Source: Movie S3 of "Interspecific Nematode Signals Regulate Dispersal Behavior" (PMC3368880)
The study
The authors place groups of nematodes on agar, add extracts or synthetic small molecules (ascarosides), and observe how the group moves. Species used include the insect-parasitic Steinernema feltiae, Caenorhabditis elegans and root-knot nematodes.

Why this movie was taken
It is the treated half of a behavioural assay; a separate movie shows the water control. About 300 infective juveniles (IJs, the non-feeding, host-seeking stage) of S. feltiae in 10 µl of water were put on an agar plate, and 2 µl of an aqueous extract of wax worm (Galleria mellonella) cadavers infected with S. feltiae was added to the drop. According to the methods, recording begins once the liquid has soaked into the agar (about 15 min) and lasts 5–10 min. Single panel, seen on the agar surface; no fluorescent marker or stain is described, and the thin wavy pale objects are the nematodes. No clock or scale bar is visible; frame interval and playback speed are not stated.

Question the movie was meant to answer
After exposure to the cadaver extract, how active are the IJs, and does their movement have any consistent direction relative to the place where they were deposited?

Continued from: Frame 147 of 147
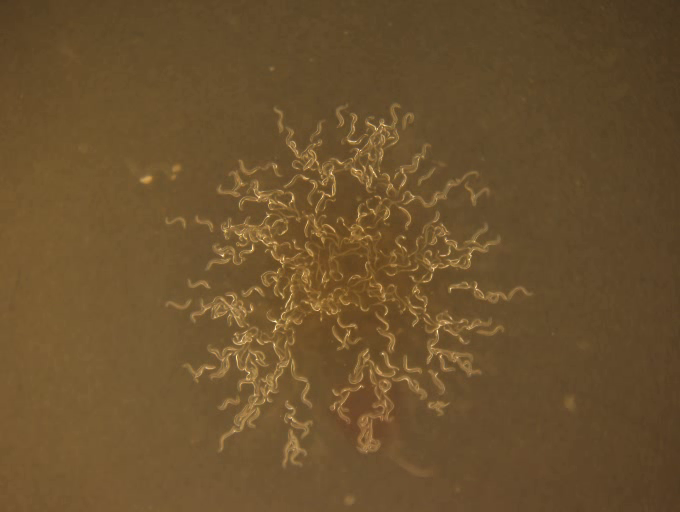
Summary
Infective juveniles crawl by alternating dorsal and ventral muscle contractions, which travel as bends and push against agar through a thin water film. With no stated frame interval, times are frame numbers. At frame 1 the juveniles are crowded centrally, with strings already radiating; soaking, drying or earlier dispersal could have made these. Throughout, central worms bend and regroup vigorously, with knots forming and loosening (frames 57–130), a file appearing and breaking (139–147), and a sparse patch opening at the end. The centre never empties.

At the margin, bends pass from the outer end of the body to the inner end on most sides in every interval, as expected of worms crawling forward with heads outward. The strings shed leading worms on the left at about frames 5, 79 and 122. The first of these moves both its ends outward by 0.7–0.8 of a body length by frame 147; other free left-hand worms and several upper tips gain about 0.4, and right-hand tips 0.2–0.35. The lowest clump draws slightly inward. One bending cycle of the upper-left loner takes nearly 60 frames and carries it only about a quarter of a body length, while its bends slide back over the agar: film drag and slip probably waste most of the effort.

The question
The exposed juveniles are persistently active. Central postures become unrecognisable within roughly five to ten frames; marginal ones last two to three times longer. Marginal movement has a consistent direction, radially away from the deposit: tips on opposite sides move in opposite directions while specks on the agar stay fixed. It is slow and uneven, not mass departure. In the centre I cannot follow heads, so I claim no shared heading there.

The companion water-control movie differs strongly. Its juveniles sit in dense knots, keep most of their posture sixteen frames later, and show no outward or inward run of bends at the margin. If both movies play at the same rate, this supports both arousal and outward movement by the extract, but it is one plate each, and the control worms are more tightly clumped. In other work, S. feltiae also dispersed more after exposure to macerate of its own infected hosts [PMC8672421]. Nothing here identifies the active compound, and without the frame interval I cannot give a speed.

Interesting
First, central worms make long, open, quick bends and marginal worms tighter, slower waves. Motor feedback may be matching gait to film depth, as proposed for *C. elegans* [PMC4277086]; I am confident of the difference in tempo, less of the cause. Varying film depth without extract, and tracking curvature, would test it.

Second, a leading juvenile leaves the upper-left string at about frame 5, and another comes free behind it at about frame 122 and stays in line to the end. It may follow a wet or chemical track, or simply share a radial path. I am sure of the separations, unsure of following. Tracking individuals on pre-made worm tracks versus plain water tracks would help.

Third, spreading is uneven: the left gains most, while the lowest clump retreats. Local moisture, clumping or an uneven extract gradient could cause this; confidence is low with one plate. Replicates with rotated plates, measured film and dyed extract would separate these.

